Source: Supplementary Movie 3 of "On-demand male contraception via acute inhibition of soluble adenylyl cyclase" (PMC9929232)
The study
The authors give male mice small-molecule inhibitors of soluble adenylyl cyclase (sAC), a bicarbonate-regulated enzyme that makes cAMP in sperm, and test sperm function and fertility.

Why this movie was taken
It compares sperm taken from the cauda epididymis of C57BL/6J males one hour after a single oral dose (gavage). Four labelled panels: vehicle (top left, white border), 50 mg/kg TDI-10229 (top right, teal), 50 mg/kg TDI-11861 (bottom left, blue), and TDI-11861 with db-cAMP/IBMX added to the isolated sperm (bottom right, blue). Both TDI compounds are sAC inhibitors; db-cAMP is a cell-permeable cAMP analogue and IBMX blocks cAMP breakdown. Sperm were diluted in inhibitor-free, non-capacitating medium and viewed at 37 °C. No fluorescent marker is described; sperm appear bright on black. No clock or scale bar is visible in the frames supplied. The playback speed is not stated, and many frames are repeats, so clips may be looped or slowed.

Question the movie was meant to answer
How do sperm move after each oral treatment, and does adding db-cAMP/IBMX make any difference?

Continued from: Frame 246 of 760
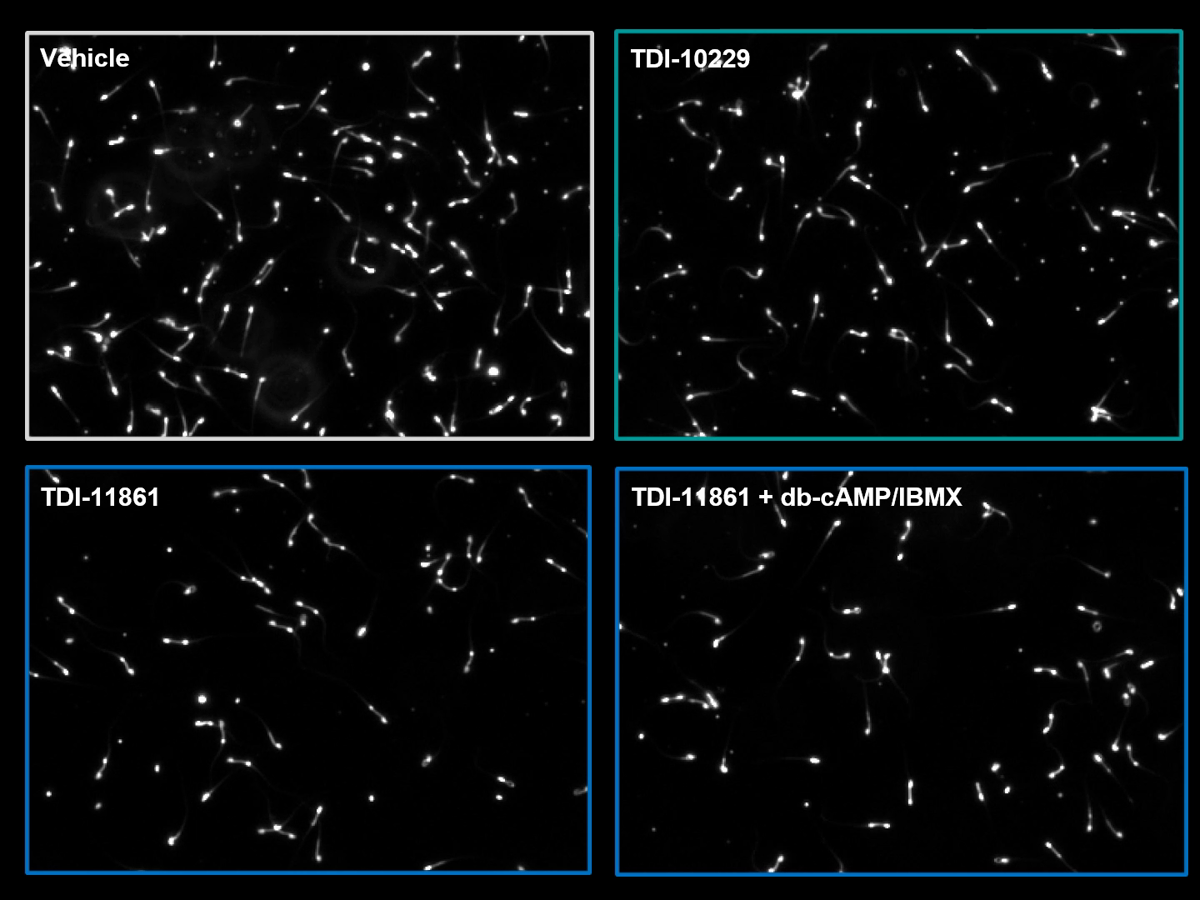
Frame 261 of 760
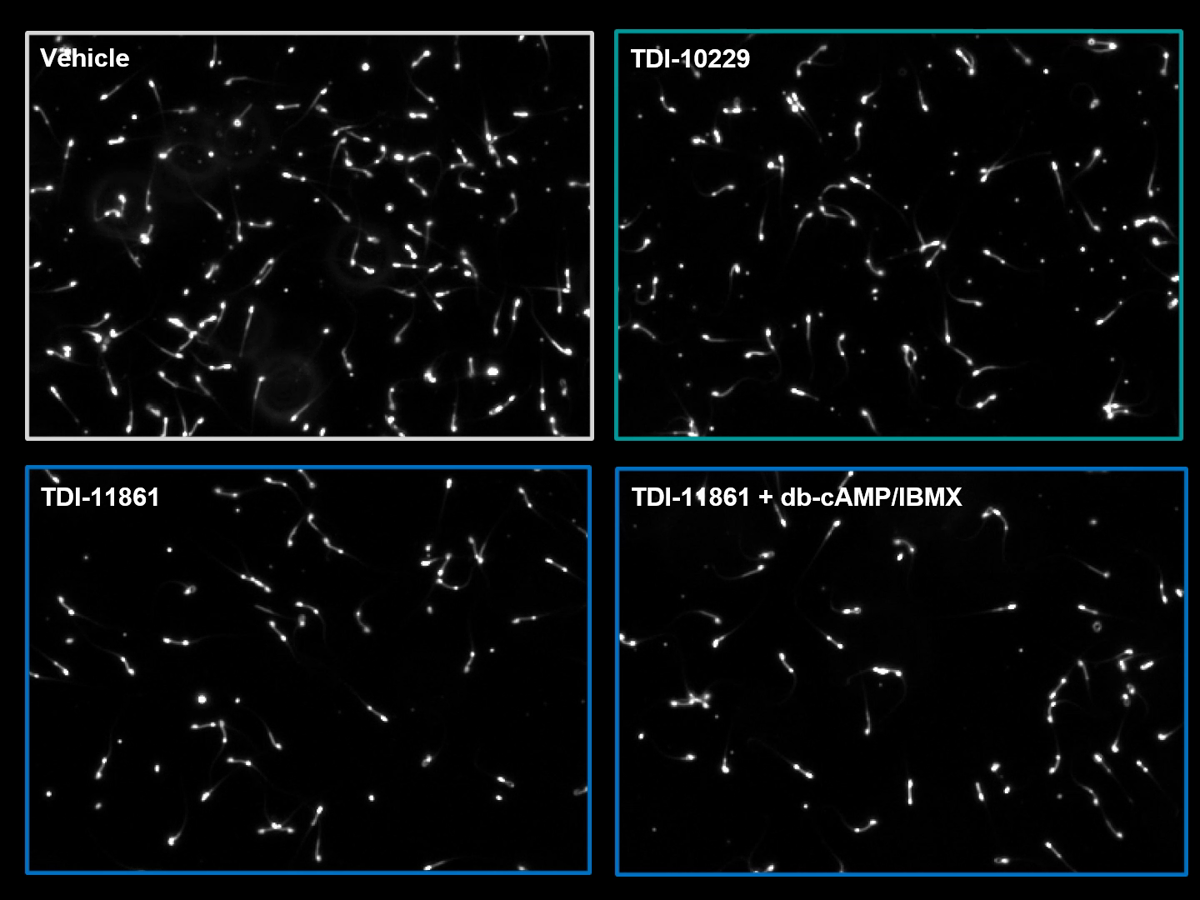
TDI-10229 sperm still turn dynein-driven bending into progress. One in the lower field advances steadily head first, its tail trailing and changing curve, while neighbours take other headings as their midpieces bend and reopen. The head-joined group flexes its tails and moves onward past a fixed particle, so its members still push together. Straight-tailed cells in the same fluid stay put, so flow is not carrying the swimmers. Many cells reposition abruptly at the start because the clip restarts, so I rely on the gradual movement that follows.

TDI-11861 sperm mostly keep their places and curves. After the restart, a mid-field cell bends its way from crosswise to lengthwise and one at the upper edge turns, showing that a beat is possible in a minority, consistent with low but uneven cAMP.

With db-cAMP/IBMX, the central pair folds, an upper cell curls as it swims upward, and both side groups rearrange, so restored signalling drives travel as well as bending. Several neighbours never respond. Vehicle sperm remain mixed.

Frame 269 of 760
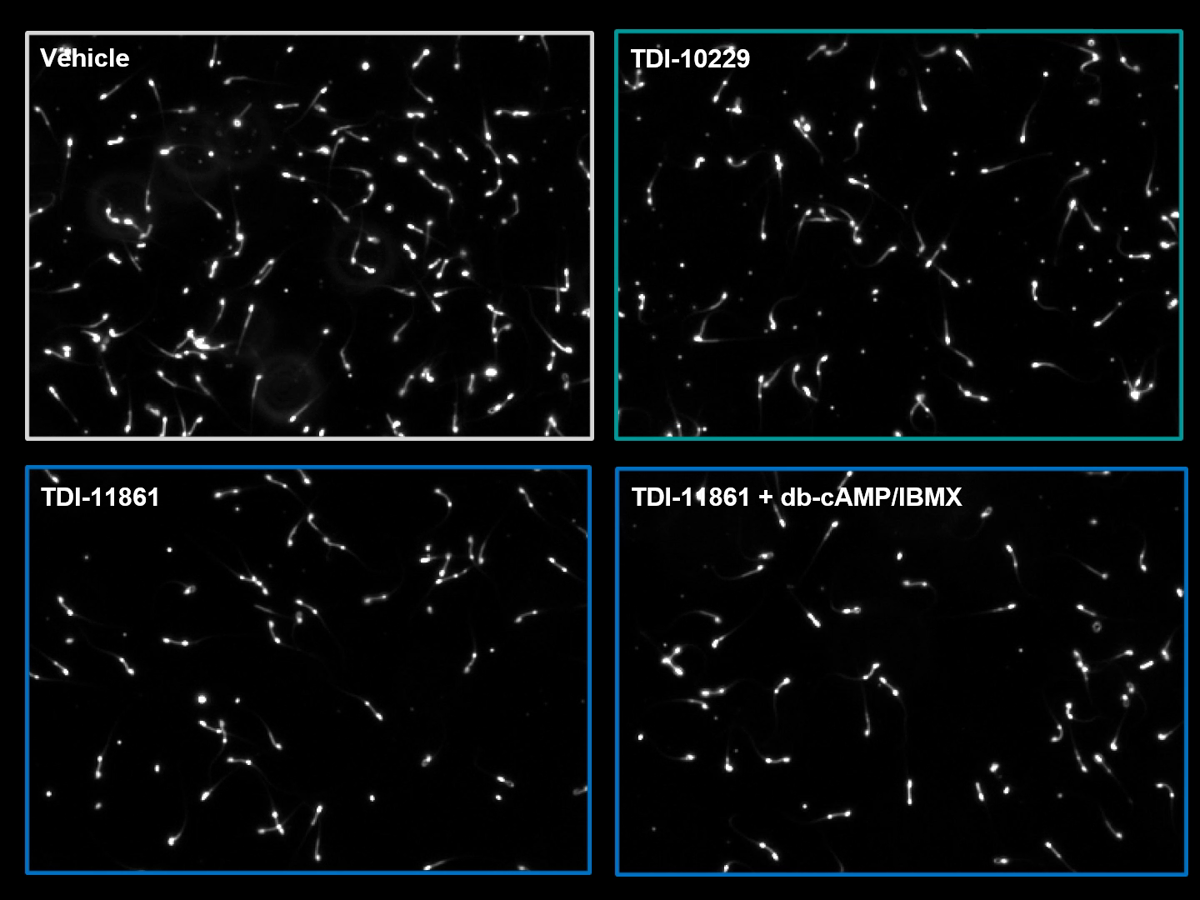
After db-cAMP/IBMX, TDI-11861 sperm bend to and fro as they move in the last part of the pass. A lower sperm goes on arching and straightening as it advances, the central pair draws into a V, and the side group spreads. This needs dyneins to alternate across the axoneme, which fits restored PKA signalling. Straight-tailed neighbours still do not respond.

TDI-10229 sperm also keep cycling. Cells in the lower field fold and open as they swim, and a pair joined at the heads climbs with both tails changing curve, while resting sperm and free particles stay fixed.

The last view is the opening arrangement again, so differences from the view before it are not behaviour. In particular, the mid-field TDI-11861 sperm lying crosswise, the loosened curve in its crowded group and the sperm back near the upper edge come from that restart. Until then the mid-field cell flexes while pointing lengthwise and most TDI-11861 flagella stay silent. Vehicle sperm re-bend and swim in places among many still cells.

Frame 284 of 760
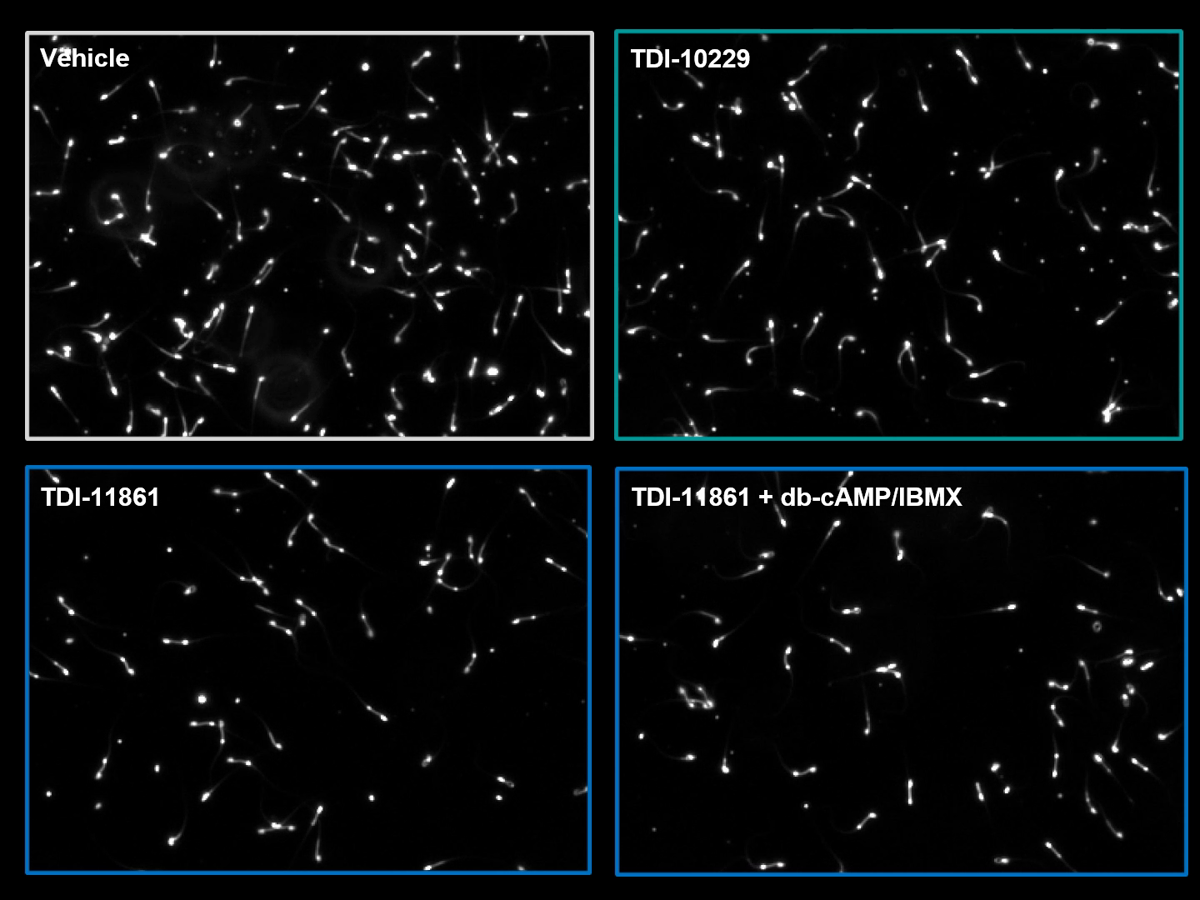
TDI-10229 sperm turn alternating dynein activity into travel in several directions. In the lower field, one advances steadily head first while its trailing tail changes curve, and a second moves inward from the lower edge. Farther up, a third swims down until its head meets a neighbour that has not moved. These paths are gradual and diverge among fixed particles, so neither flow nor a clip restart explains them. A pair joined at the heads, its two tails arching apart and closing, climbs as one, so the two beats add thrust. This fits cAMP signalling having returned in many of these cells.

After db-cAMP/IBMX, an upper sperm bends sharply and straightens as it advances, the side group spreads and the central pair refolds. Several straight-tailed cells remain inert, so rescue is still partial.

TDI-11861 sperm mostly hold place and curve. The mid-field cell again beats its way from crosswise to lengthwise and one crowded tail re-curves, but both repeat earlier passes and add no independent evidence of recovery. Vehicle sperm remain mixed, with about a quarter swimming or re-bending among still cells.

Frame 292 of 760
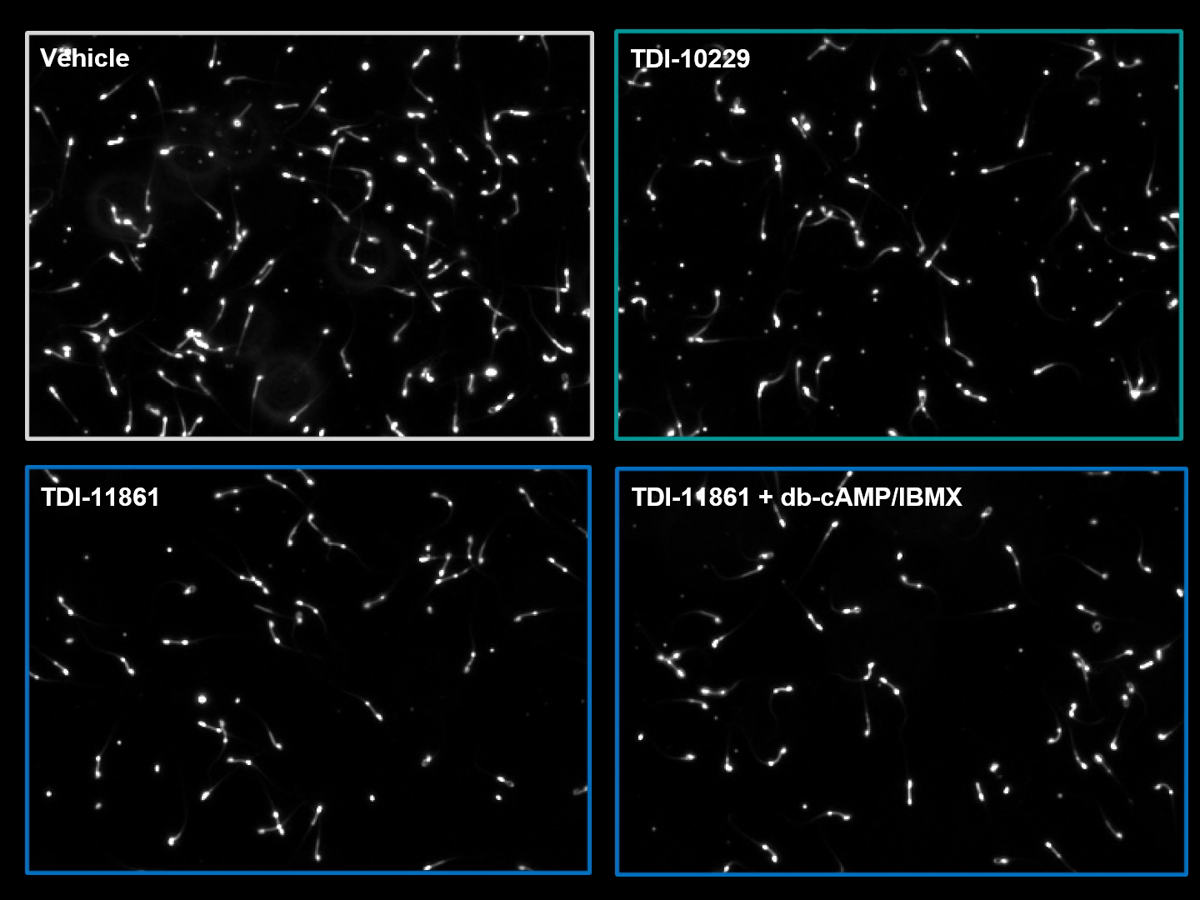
TDI-10229 sperm again turn the flagellar beat into progress, before another clip restart. In the lower field, one sperm advances steadily head first with its tail trailing, and others make headway in diverging directions while straight-tailed neighbours stay put. Repeated bends driven by alternating dyneins explain this, flow does not. Then all of them jump back against their own headings, which a flagellum could not do, while resting cells and free particles hold their places.

In the TDI-11861 group, the mid-field cell's return to crosswise and the reappearance of a sperm near the crowded cells come only with that jump, so they are not new beating. Until then the mid-field cell keeps flexing and the upper-edge cell swings along the edge, while most flagella stay silent.

With db-cAMP/IBMX, the largest change in the central pair and side group comes with the same jump and does not count. Gradual re-bending and upward progress of an upper cell still support partial rescue. Most vehicle cells hold their place, while a minority swim.

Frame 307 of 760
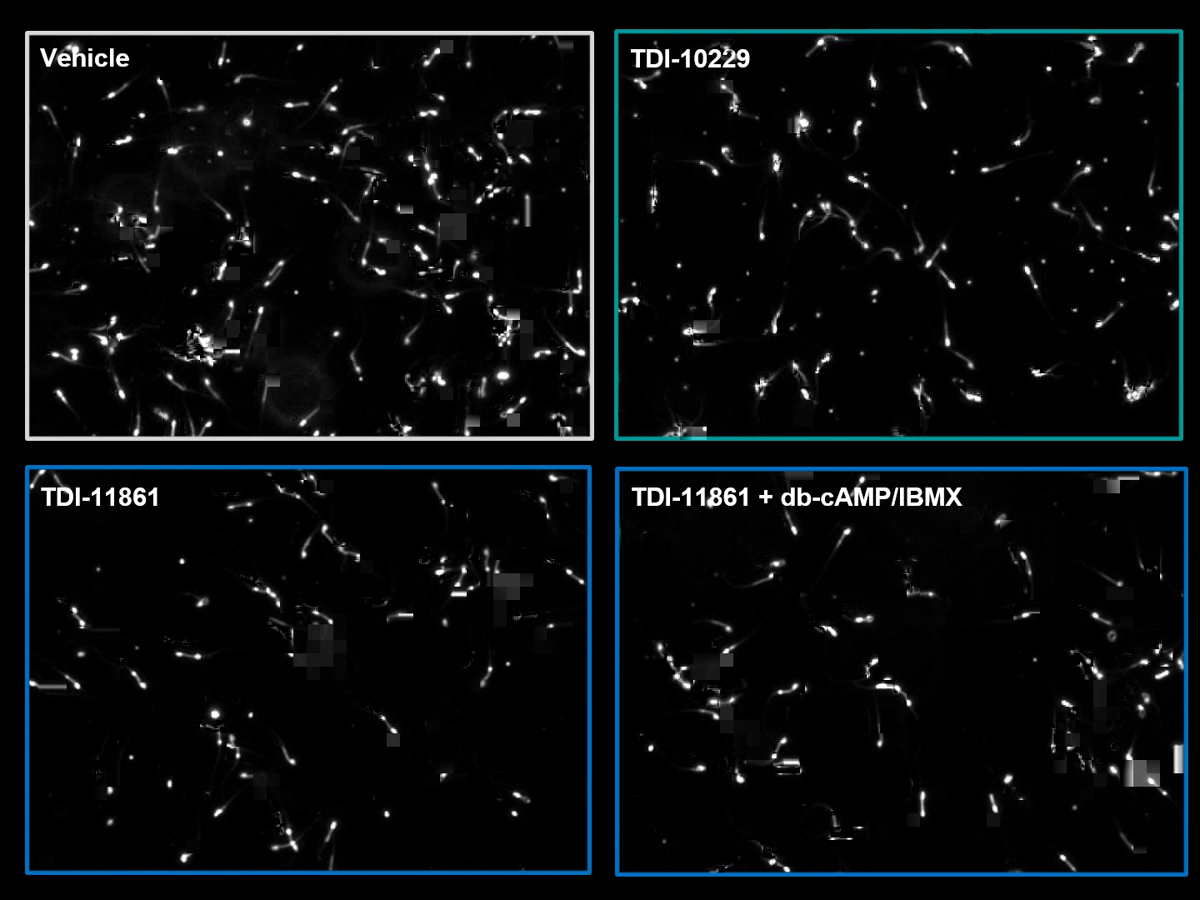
After db-cAMP/IBMX, TDI-11861 sperm run repeated bending cycles and some advance with them. An upper sperm alternates between straight and curved as it swims past a stationary particle, another below it curls and reopens, and the central pair folds, all without inert particles moving. Dyneins must therefore switch sides of the axoneme, as expected if added cAMP signalling restores PKA activity. Straight-tailed neighbours still do not respond.

TDI-10229 sperm also fold and unfold, and many swim in different directions until they jump back against their own headings. Sperm and particles in the vehicle and TDI-11861 groups are displaced together at the same time, so the whole sequence has been re-spliced. Until then, most TDI-11861 flagella stay silent, with the mid-field cell bending alternately as it turns, and vehicle sperm are mixed. The final smears are compression, not damage.

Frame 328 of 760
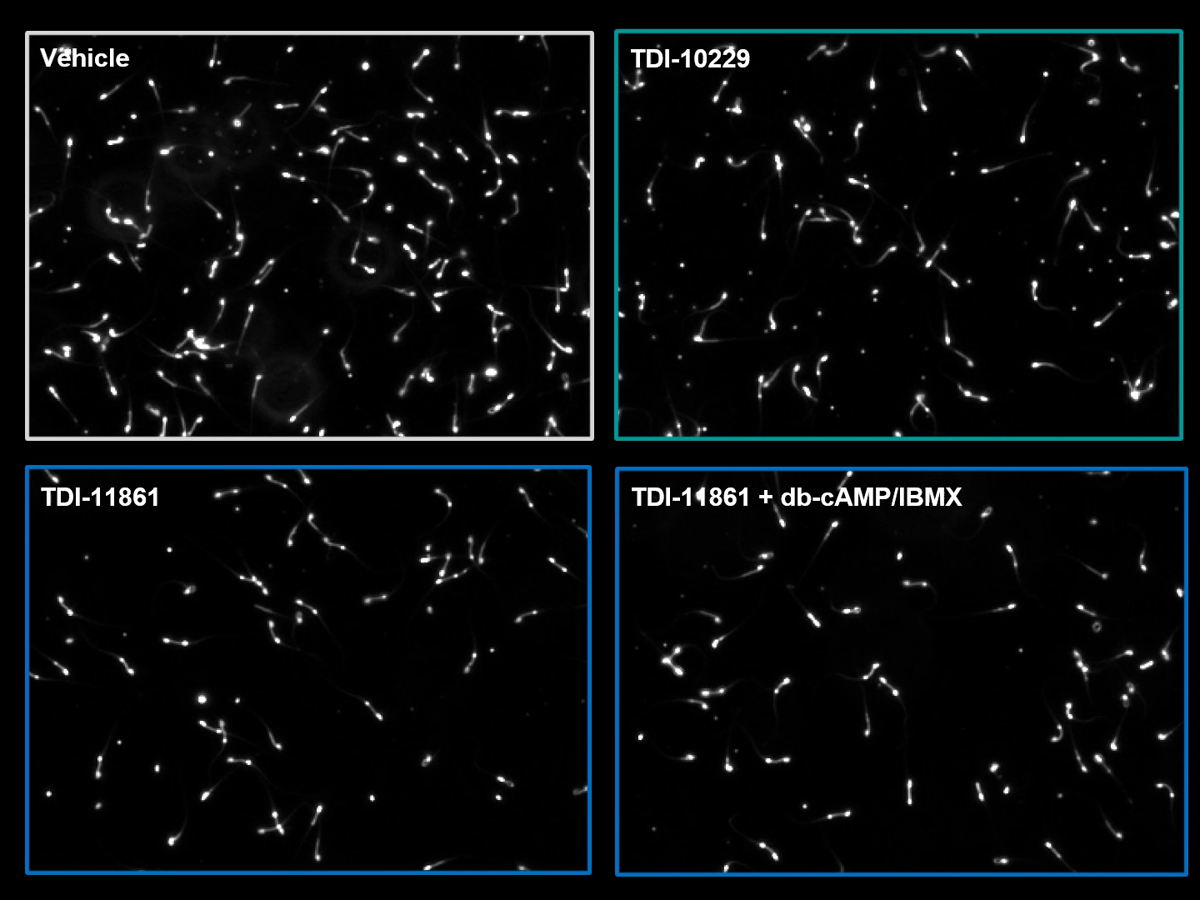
TDI-10229 sperm supply most of the readable evidence here, and their flagella keep beating and carrying them. The head-joined pair climbs as its tails re-curve, a larger joined group moves on together, and several lower cells straighten, re-bend and travel, while straight-tailed neighbours and free particles hold their places. Movement among fixed neighbours fits active dyneins and recovered cAMP signalling in many, but not all, of these cells.

Compression corrupts the other three groups until the end, so their apparent clumping and disappearance say nothing about motility. When the picture clears, the sperm are intact and the whole field is back at the opening arrangement of the clip. Matching places and curves in that view therefore come from the restart: they cannot show that TDI-11861 axonemes were quiet meanwhile, and the mid-field cell, which beats and turns in clear passes, illustrates the risk. For the same reason, the rearranged side group after db-cAMP/IBMX is no evidence for rescue in this stretch.

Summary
Cauda sperm are nearly quiescent until cAMP made by sAC activates PKA and dynein drives the flagellar beat. One stretch of behaviour repeats about every 23 frames, and the whole 152-frame sequence plays five times. Later passes are exact replays and cannot show recovery or persistence; sudden returns to old poses (frames 25, 71, 117, 223, 269) are restarts. Within a pass (frames 1 to 23), about four in five TDI-11861 sperm hold their place and tail curve. Two clearly beat and turn, advancing about two head-to-midpiece lengths. About two thirds of TDI-10229 sperm move, the fastest by about five lengths and in diverging directions. About a quarter of vehicle sperm move; the kymograph shows some leaving one cluster beside stationary signals. With db-cAMP/IBMX, about a quarter to a third of TDI-11861 sperm bend alternately and move, several by two to three lengths, beside silent straight-tailed neighbours. Dynein and energy supply therefore still work in the responders, and missing cAMP best explains their rest. Compression hides parts of the groups around frames 153–180 and 305–328; the cells reappear intact.

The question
The movie answers this for one short field per group. After oral TDI-11861 most sperm barely move. After TDI-10229 most beat and progress, more than in this vehicle field. Adding db-cAMP/IBMX restores beating and forward movement to a minority of TDI-11861 sperm, to roughly the vehicle level. Frames 1 and 23, the two ends of one pass, show it best. A likely explanation is how long each drug stays bound: on purified sAC at 37 °C, mean residence is about 8 s for TDI-10229 and 390 s for TDI-11861 (PMC9554468). The movie measures neither cAMP nor binding, gives no clock, and lacks vehicle sperm with db-cAMP/IBMX. The vehicle field may be a poor sample: in the paper's movie after injected vehicle (Supplementary Movie 4), about half the sperm leave their place.

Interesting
First, a few TDI-11861 sperm still beat, notably a mid-field cell that bends its midpiece alternately while turning. They may retain more cAMP or have less inhibited sAC. I am sure of the movement, unsure of the cause. Single-cell cAMP imaging, or more inhibitor added in the dish, would test this.

Second, rescue is partial by number of cells: responders swim, while neighbours show nothing. Sticking to the glass, damage or too little cAMP could each explain the silent ones. In sperm lacking sAC, 8Br-cAMP rescues motility better than db-cAMP (PMC11855772). My confidence is moderate, because the clip is short. Dose series of both analogues, with and without IBMX and also on vehicle sperm, would distinguish these.

Third, TDI-10229 sperm joined at their heads travel as units: a pair climbs about four lengths and a larger group about two, past fixed particles. Joined tails seem to push together rather than cancel. The travel is clear, the cause of joining is a guess. Comparing speeds of joined and single cells, then gently separating them, would test it.

